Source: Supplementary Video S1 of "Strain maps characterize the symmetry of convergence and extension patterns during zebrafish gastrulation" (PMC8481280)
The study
The authors image the nuclei of whole living zebrafish embryos by light sheet microscopy, from gastrulation to early segmentation, and use the nuclear movements to compute velocity fields and maps of tissue deformation over the embryo surface.

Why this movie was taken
It is the basic recording of normal development on which the later analysis rests. The wild-type embryo was injected at the 1-cell stage with H2B-GFP mRNA, so nuclei appear white on black; no drug treatment is indicated. It was embedded in low melting point agarose in a tube at 28.5 °C and imaged on a custom multi-view light sheet microscope (DSLM) from four orthogonal directions, 2 µm between planes, every 2 min. Left panel: dorsal view; right panel: ventral view. The "A" at the top marks anterior (animal pole side); posterior (vegetal pole side) is down. The printed clock runs from 07:30 to 12:28 hours post-fertilization (hpf). No scale bar is printed.

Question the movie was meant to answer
How do cells over the dorsal and ventral surfaces move and change their distribution during this period?

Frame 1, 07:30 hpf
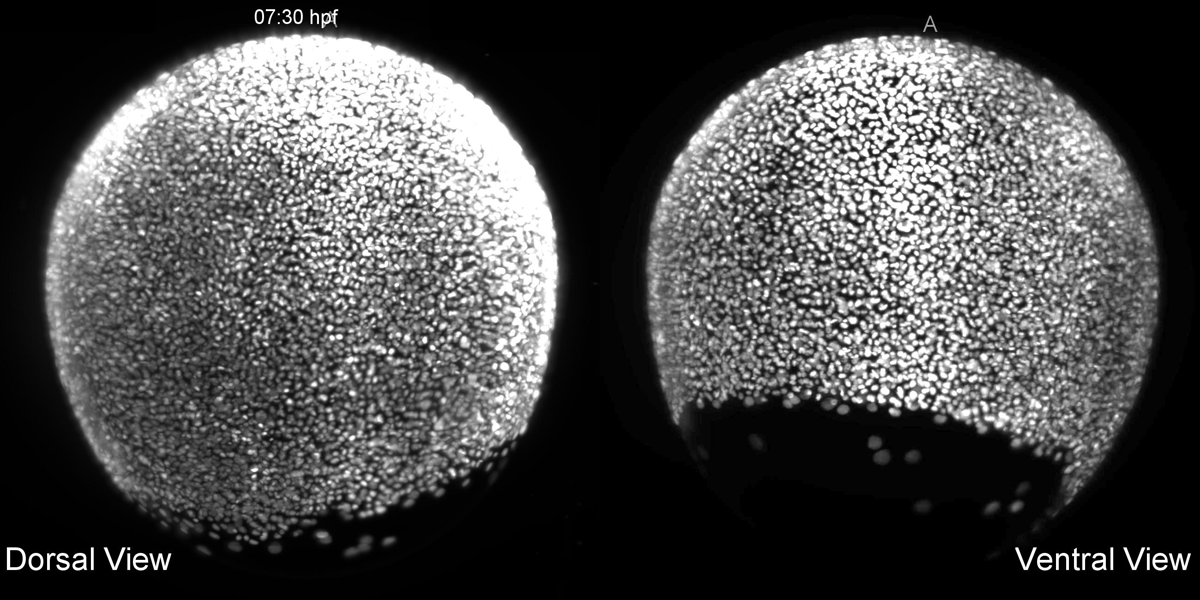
This is a zebrafish gastrula wrapping itself around its yolk while laying down its body axis. H2B-GFP incorporates into chromatin, so each spot is a nucleus and the nucleus-free yolk is dark. The blastoderm comprises a thin outer enveloping layer and deep cells beneath it, and rests on the yolk syncytial layer, whose nuclei share one cytoplasm. From other work, epiboly pulls this cap vegetally, while mesendoderm internalizes at the margin and convergence and extension bring lateral cells dorsally and lengthen the axis. Tracking nuclei will show how these movements differ between the dorsal and ventral sides.

At 07:30 hpf, epiboly is well advanced but incomplete: a nearly continuous sheet of nuclei ends at a sharp margin, leaving yolk exposed vegetally. The margin lies farther from the animal pole in the dorsal view than in the ventral view, which may reflect embryo tilt as much as unequal advance. Large, sparse nuclei beyond it are probably yolk syncytial, although leading enveloping-layer cells are possible. Dorsal nuclei look smaller and more crowded than ventral ones, consistent with layering and early convergence, but no distinct midline axis stands out yet. The glare near the dorsal animal pole is saturated signal, so it cannot be read as cell density.

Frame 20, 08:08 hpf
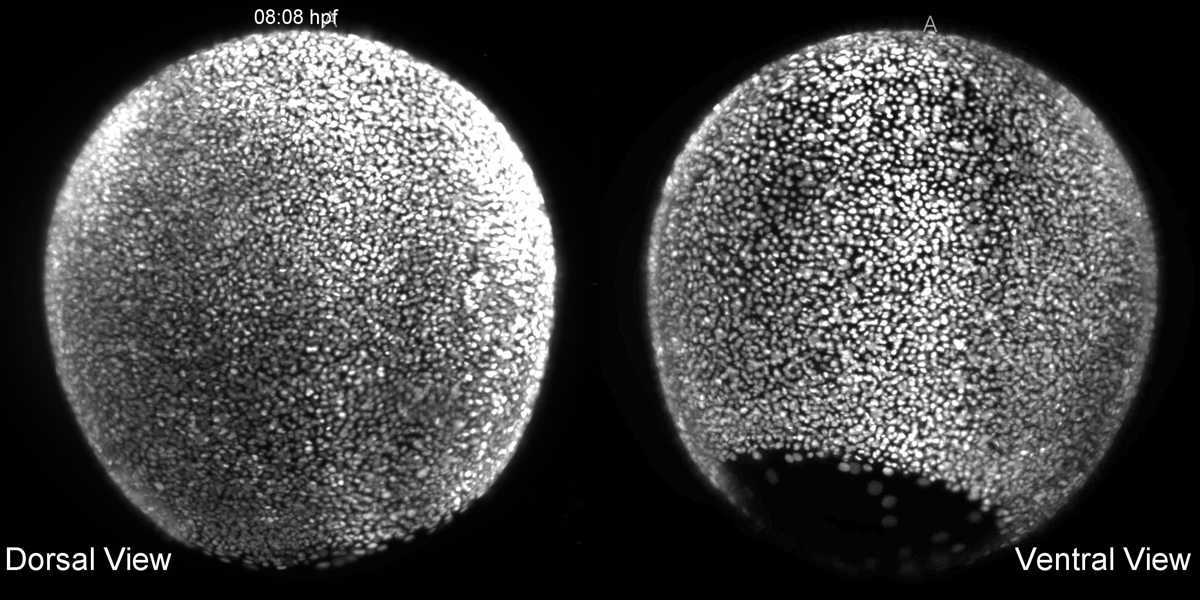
The blastoderm is still closing over the yolk: its ventral margin advances steadily toward the vegetal pole and its rim narrows, while the dorsal margin has nearly rounded out of view. The margin is past the widest part of the yolk, so further advance requires its circumference to shrink. In other work, a contractile actomyosin band in the yolk syncytial layer helps pull and tighten it; actin is unlabelled here.

The large isolated nuclei also travel vegetally, but more slowly than the margin, so the gap ahead of the blastoderm shrinks. Their movement within cell-free yolk strengthens the yolk syncytial reading, since enveloping cells would stay joined in an epithelium.

Dorsally, convergence and extension are already running, although no midline structure stands out in nuclear density. Nuclei on both flanks drift toward a nearly still midline at roughly 6 to 9 degrees of arc per hour, while midline nuclei separate along the axis, the anterior ones moving toward the animal pole and the posterior ones vegetally. Ventral nuclei near the animal pole become more widely spaced, while those by the margin remain crowded. Epibolic thinning and departure toward dorsal probably both contribute, though dimmer deep nuclei could exaggerate the gaps.

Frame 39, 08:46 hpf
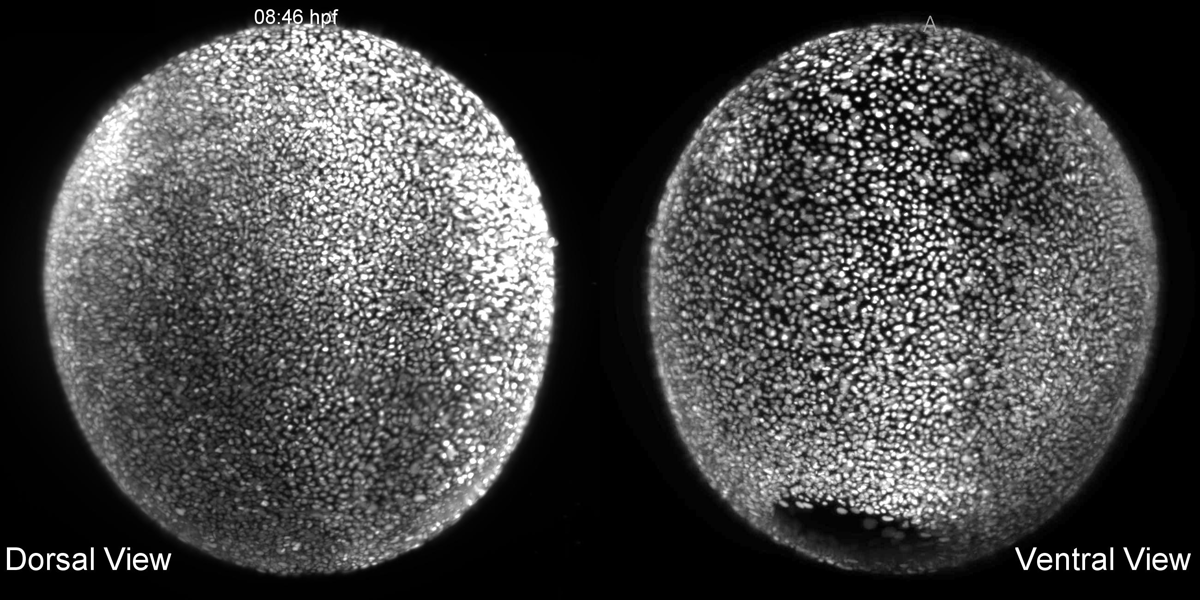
The blastoderm is closing its blastopore: the ventral margin keeps advancing vegetally and the visible yolk opening shrinks in width as well as height, so the rim is constricting as it moves. The pace looks fairly steady, though curvature hides part of the travel near the pole.

The large nuclei now separate into two behaviours. Bright oval ones, some paired, keep pace with the rim and are probably leading enveloping-layer cells or yolk syncytial nuclei attached there. Dimmer round ones farther out are being caught up, as expected for syncytial nuclei. My earlier blanket syncytial reading was therefore too broad.

On the ventral side, spacing widens further near the animal pole and now reaches toward mid-embryo, while cells by the margin stay crowded. Larger, dimmer nuclei show in the gaps, probably enveloping-layer or syncytial nuclei unmasked as deep cells thin out. Ventral nuclei move mainly vegetally but also veer outward toward the flanks, and flank nuclei in the dorsal view keep drifting to the midline from both sides. Dorsal convergence and epibolic spreading therefore drain this region together, although the dorsal sheet is still too uniformly crowded to show an axis.

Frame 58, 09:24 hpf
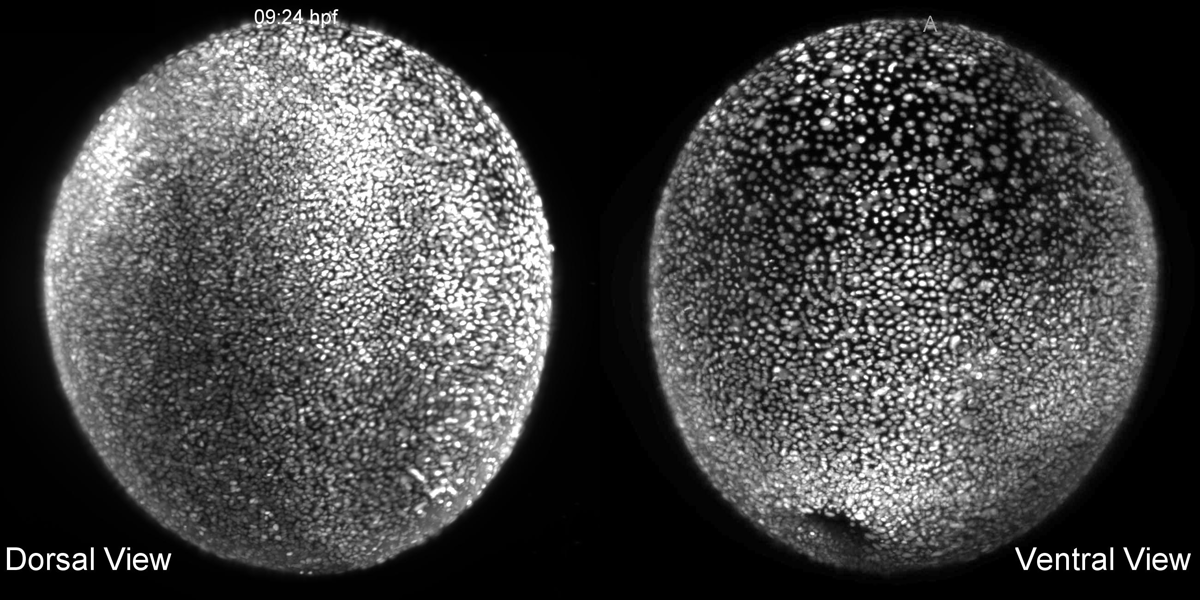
The embryo is close to sealing its blastopore while dorsal convergence, under way on both flanks, begins to show as a change in cell density. The ventral rim has shrunk the yolk opening to a small pit near the vegetal pole, and vegetal movement of nearby ventral cells has slowed to about a quarter of its earlier pace. The round nuclei ahead of the rim can no longer be picked out, probably because the blastoderm has covered them or the pit is too foreshortened.

Dorsally, gaps open behind one flank's inward-moving nuclei near the animal side, while a denser longitudinal band forms closer to the midline. Nuclei along the midline shift increasingly toward the future head and remain slower or vegetalward posteriorly, so the axis lengthens as it narrows. No notochord boundary is resolved. Elsewhere, mediolaterally polarized cells intercalate to produce this change; nuclei alone cannot confirm that.

The ventral clearing deepens and its edge retreats vegetally, leaving large, dim nuclei scattered beyond a compact deep-cell population. Deep cells leave both dorsally and vegetally: ventral nuclei curve sideways toward the flanks as they descend.

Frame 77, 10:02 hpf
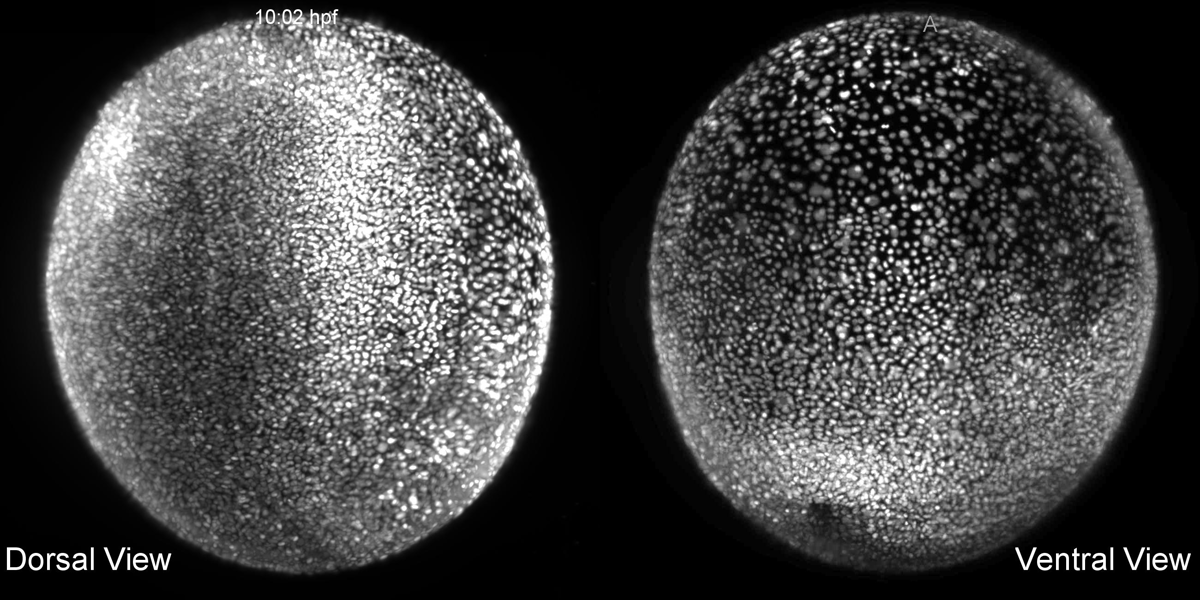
The embryo is finishing epiboly, and the ventral tissue beside the closing blastopore now turns back toward the head while dorsal convergence sharpens one flank's tissue into a longitudinal band. Bare yolk disappears from the opening by about 09:40, and the dim spot that remains contains small nuclei, so closure is probably complete or nearly so. The packed nuclei ventral to it, which had been moving vegetally, stall and then creep headward by about 5% of the embryo's diameter. At about 10 hpf, other embryos close the blastopore and form a tailbud; this crowding and reversal fit that, but no bud is distinct.

Dorsally, the dense band's outer edge moves toward the midline, and the sparse zone behind it widens and lengthens posteriorly, exposing large, separated nuclei, probably enveloping layer or future epidermis. The band is probably neural plate with underlying mesoderm. Many of its nuclei are elongated obliquely or across the axis, compatible with mediolateral intercalation but not proof of it. A faint, darker longitudinal stripe lies where nuclei from both flanks converge, so it probably marks the midline despite uneven illumination.

Ventrally, clearing extends farther along the far flank than centrally, and nuclei there still move vegetally and dorsally.

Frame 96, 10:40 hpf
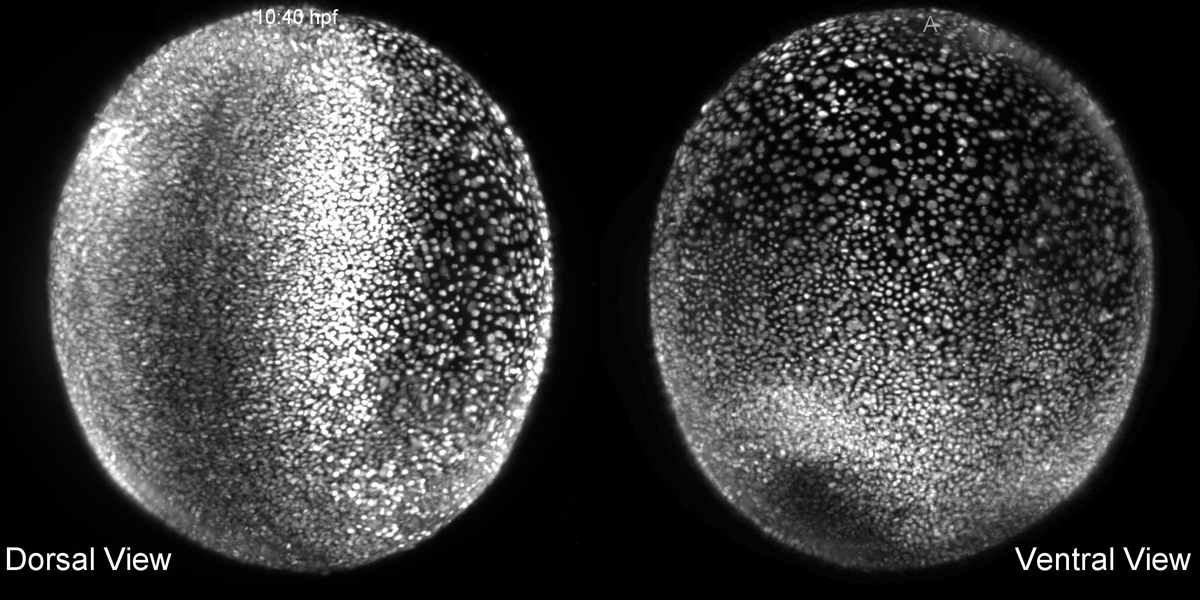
The embryo has probably finished epiboly and is now narrowing its dorsal axis while its tail end starts up the ventral side. The small dark spot of the blastopore gives way to a broader, dim patch filled with small, crowded nuclei, so the darkness there no longer means exposed yolk. These cells are probably the forming tailbud, although shading hides its depth and no clear bulge is visible. The packed nuclei in front of the patch move headward by about a tenth of the embryo's diameter, the reverse of their epiboly movement.

Dorsally, the dense band's outer edge keeps moving toward the midline and becomes straighter and sharper. Behind it, deep cells leave the flank almost to its posterior end, exposing widely spaced, large nuclei. Sustained convergence best explains this, probably gathering neural plate and underlying mesoderm while future epidermis and enveloping layer cover the flank. From about 10:30 many tissues change about twice as much per frame at once, which suggests wider frame spacing than the clock shows rather than a burst of convergence. Faint longitudinal stripes, now longer and straighter, may mark the notochord beneath the neural plate, but its borders are unresolved.

Ventrally, the flank population thins, probably by dorsal departure now that epiboly is ending.

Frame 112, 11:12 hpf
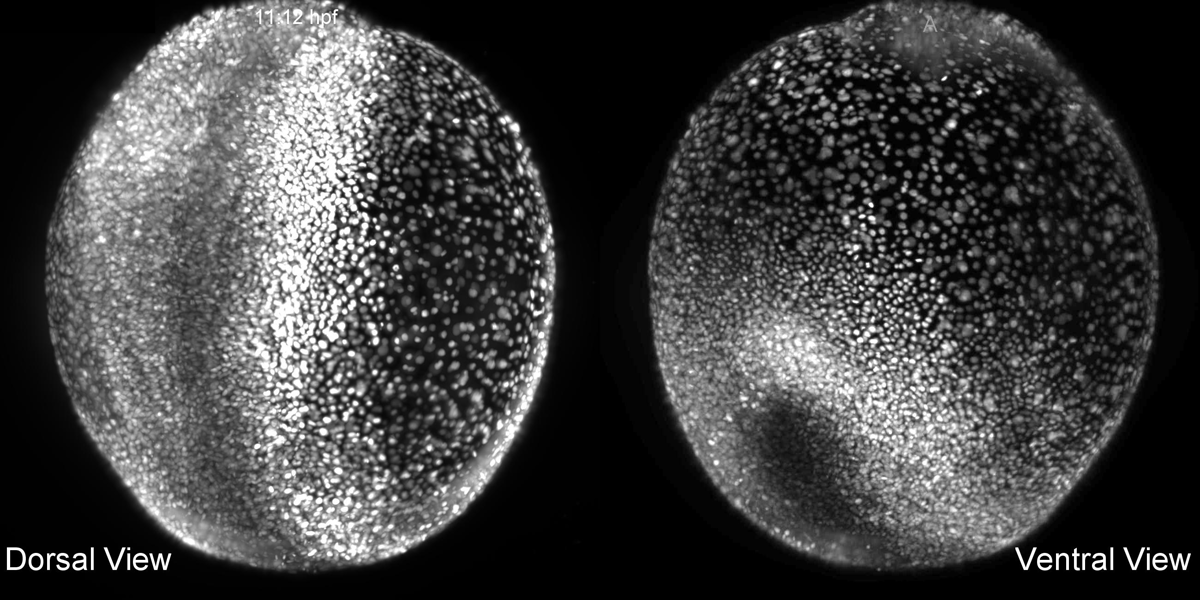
The embryo is lengthening its body axis at both ends while the dorsal tissue keeps narrowing. A rounded swelling of dense nuclei rises at the anterior pole and edges into the ventral view, probably the head rudiment with the polster, the prechordal tissue in front of it. Meanwhile, the dim tailbud patch and the packed nuclei leading it keep advancing headward up the ventral side. A tilt would bring one end into view as it hid the other, so these opposing advances favour true extension. The patch also darkens, probably because thick tissue weakens the signal.

Dorsally, the dense band keeps moving medially while the darker midline stripe stays nearly still, which argues for convergence over rotation of the embryo. Flank nuclei travel in arcs, first inward and posteriorly, then turning toward the head as they reach the midline. Larger, separated nuclei now grade away from the band's outer edge, perhaps where neural plate meets future epidermis. Behind it, the flank is sparse almost to the tail end. No somite boundaries are resolved.

Ventrally, the clearing spreads posteriorly along the far flank as its nuclei stream toward the tail end, opposite to the tailbud's own movement, so tissue circulates around the growing tail.

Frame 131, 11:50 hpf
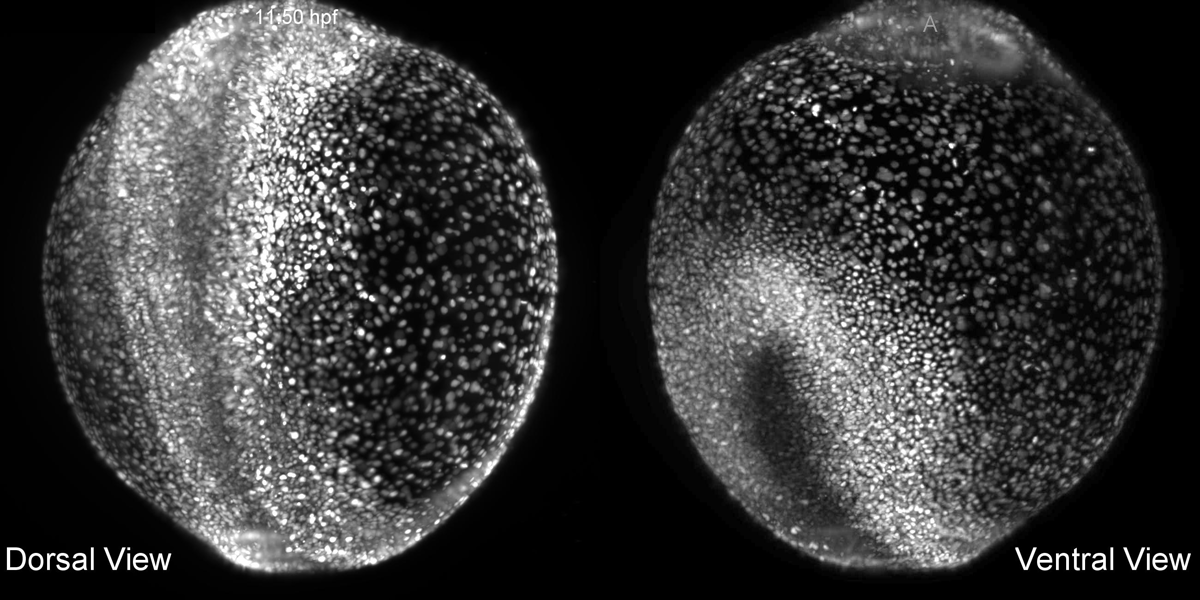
The embryo keeps condensing its axis from both sides while head and tail grow around the yolk. Dorsally, the far flank's clearing, already seen in the ventral view, now reaches the dorsal view, and its crowded tissue draws toward the midline as the near band's outer edge moves to meet it. The midline stripe between them holds its position, so embryo rotation cannot explain the convergence; the bright band followed so far is only one half of the axis. The gathering tissue is probably neural plate over paraxial mesoderm, thickening into a neural keel, though depth is not resolved and somite boundaries remain unseen.

Nuclei along the midline slide toward the head while the sparse near flank beside them barely moves, so the axis itself is shifting over the yolk and not the whole embryo. The head swelling spreads farther over the anterior pole and gains a distinct rounded mass, possibly the polster. At the other end, the tailbud's dim patch steadily lengthens and narrows up the ventral side. Crowded nuclei close into a tighter horseshoe around it, and the flank beside them clears as its nuclei stream posteriorly and curve in, consistent with cells converging on the tailbud as it extends.

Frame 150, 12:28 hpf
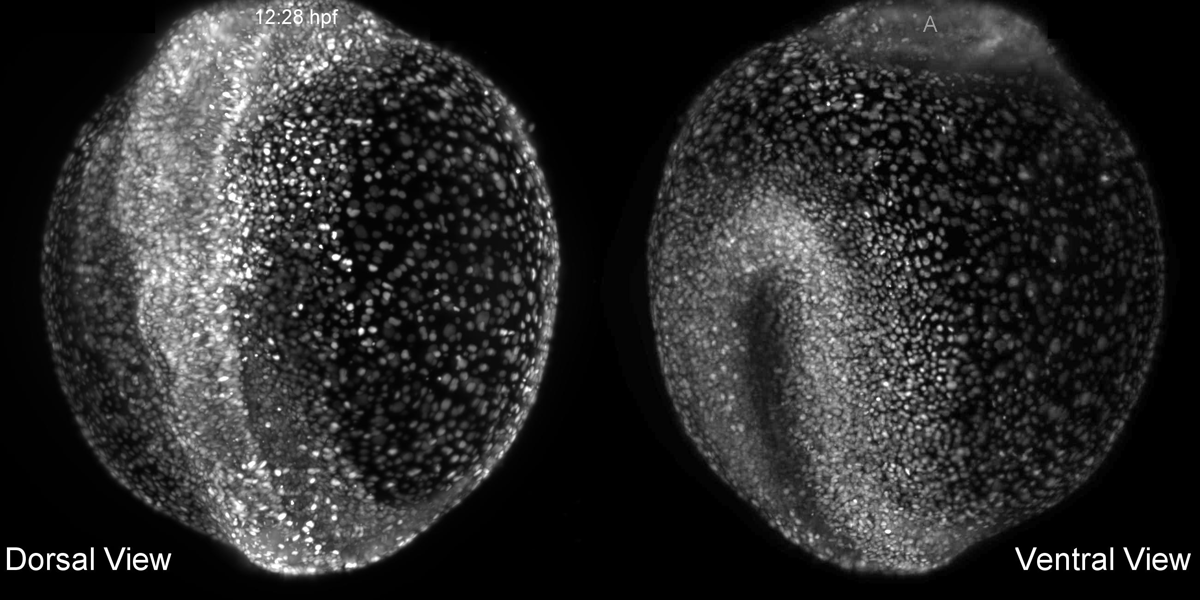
The embryo is drawing its neural plate together into a narrower tract, probably the neural keel. Both outer edges move inward and sharpen, most strongly in the trunk, while the darker midline stripe steadily fills in there and persists faintly toward the head. In other work, zebrafish neural plate cells converge and sink at the midline to make a solid keel; depth is unresolved here. The tract stays wider anteriorly, as expected of future brain versus spinal cord.

As the near edge withdraws, it uncovers a dim field of small, packed nuclei beside the posterior trunk, probably paraxial mesoderm beneath sparser epidermis. Somite boundaries remain unresolved. Bright nuclei lateral to the anterior tract lag behind its edge and could be epidermal or neural-border cells.

Ventrally, the tailbud's horseshoe advances toward the head and its dark centre narrows to a slit, showing continued extension with convergence. Nuclei between head and tailbud become more closely spaced. The rounded head mass blurs, so my polster identification remains uncertain.

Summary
The zebrafish gastrula builds its body axis by spreading cells over the yolk while gathering them dorsally, and both run together from the start. From 07:30 epiboly carries the margin vegetally past the yolk's widest part until it constricts; bare yolk disappears from the opening by about 09:40, so closure is probably complete or nearly so by 10:02. Deep cells thin out ventrally from the animal side, leaving large, scattered nuclei.

Dorsally, nuclei on both flanks already drift toward a nearly still midline at 07:30 to 08:08, and midline nuclei separate along the axis. The result shows in cell density from 09:24, as a band whose edge sharpens through 11:12. Between 09:24 and 10:02 ventral cells by the blastopore reverse and move headward, leading the tailbud up the ventral side. From 11:12 the head swelling rises anteriorly. By 12:28 a narrow tract, probably neural keel over mesoderm, lies between sparse flanks. In other embryos the epiblast peaks in epiboly before convergence, while mesendoderm does both throughout (PMC6917746), and the hindbrain plate converges at 10 to 12 hpf without lengthening (PMC12509490). Nuclei show rearrangement but not the forces.

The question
The movie answers this well for surface flow, less so for complete cell histories. Dorsal tissue goes from a broad, crowded sheet (07:30, 08:46) to a band with one visibly cleared flank (10:02, 11:12), then a narrow tract with two (12:28). Ventral tissue first moves vegetally and outward toward the flanks (07:30 to 09:24). It then divides: cells around the closed blastopore advance headward with the tailbud, while the far flank's nuclei keep streaming posteriorly (10:40 to 11:50). Local nuclear motion and loss of flank cells beside a densifying axis support dorsal convergence, but no cell is followed from the ventral to the dorsal view. Rates after about 10:30 are uncertain, because frame-to-frame changes roughly double across tissues, as if frames were spaced wider than the clock shows. Contributions of each layer need tracking in depth; uneven brightness limits density estimates.

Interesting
First, the midline stripe fills in the trunk by 12:28, while the tailbud horseshoe keeps a dark slit. The slit may be the stripe's posterior continuation, so the keel could form later posteriorly. I am moderately unsure, because thick tissue also dims signal. Optical cross-sections with a membrane label and a neural marker such as sox2 would test it.

Second, tissue circulates around the growing tail: from 10:40 flank nuclei stream posteriorly, curve in, and the tailbud runs the opposite way. This could feed cells into the tail, or the flank could simply be displaced as the tail advances. I am sure of the opposed flows, unsure of the supply. Photoconverting a flank patch and asking whether its cells join the tailbud would decide. The flanks' apparent difference in clearing time is probably oblique viewing, since both converge from the start and the far flank clears in the ventral view by 10:02.

Third, bright nuclei lag outside the anterior tract's edge at 12:28, suggesting neighbouring tissues converge at different rates. They could be neural-border cells or epidermis; I am fairly sure of the lag, unsure of identity. Tracking them with a border reporter such as foxd3 or dlx3b, plus an epidermal marker, would identify them.

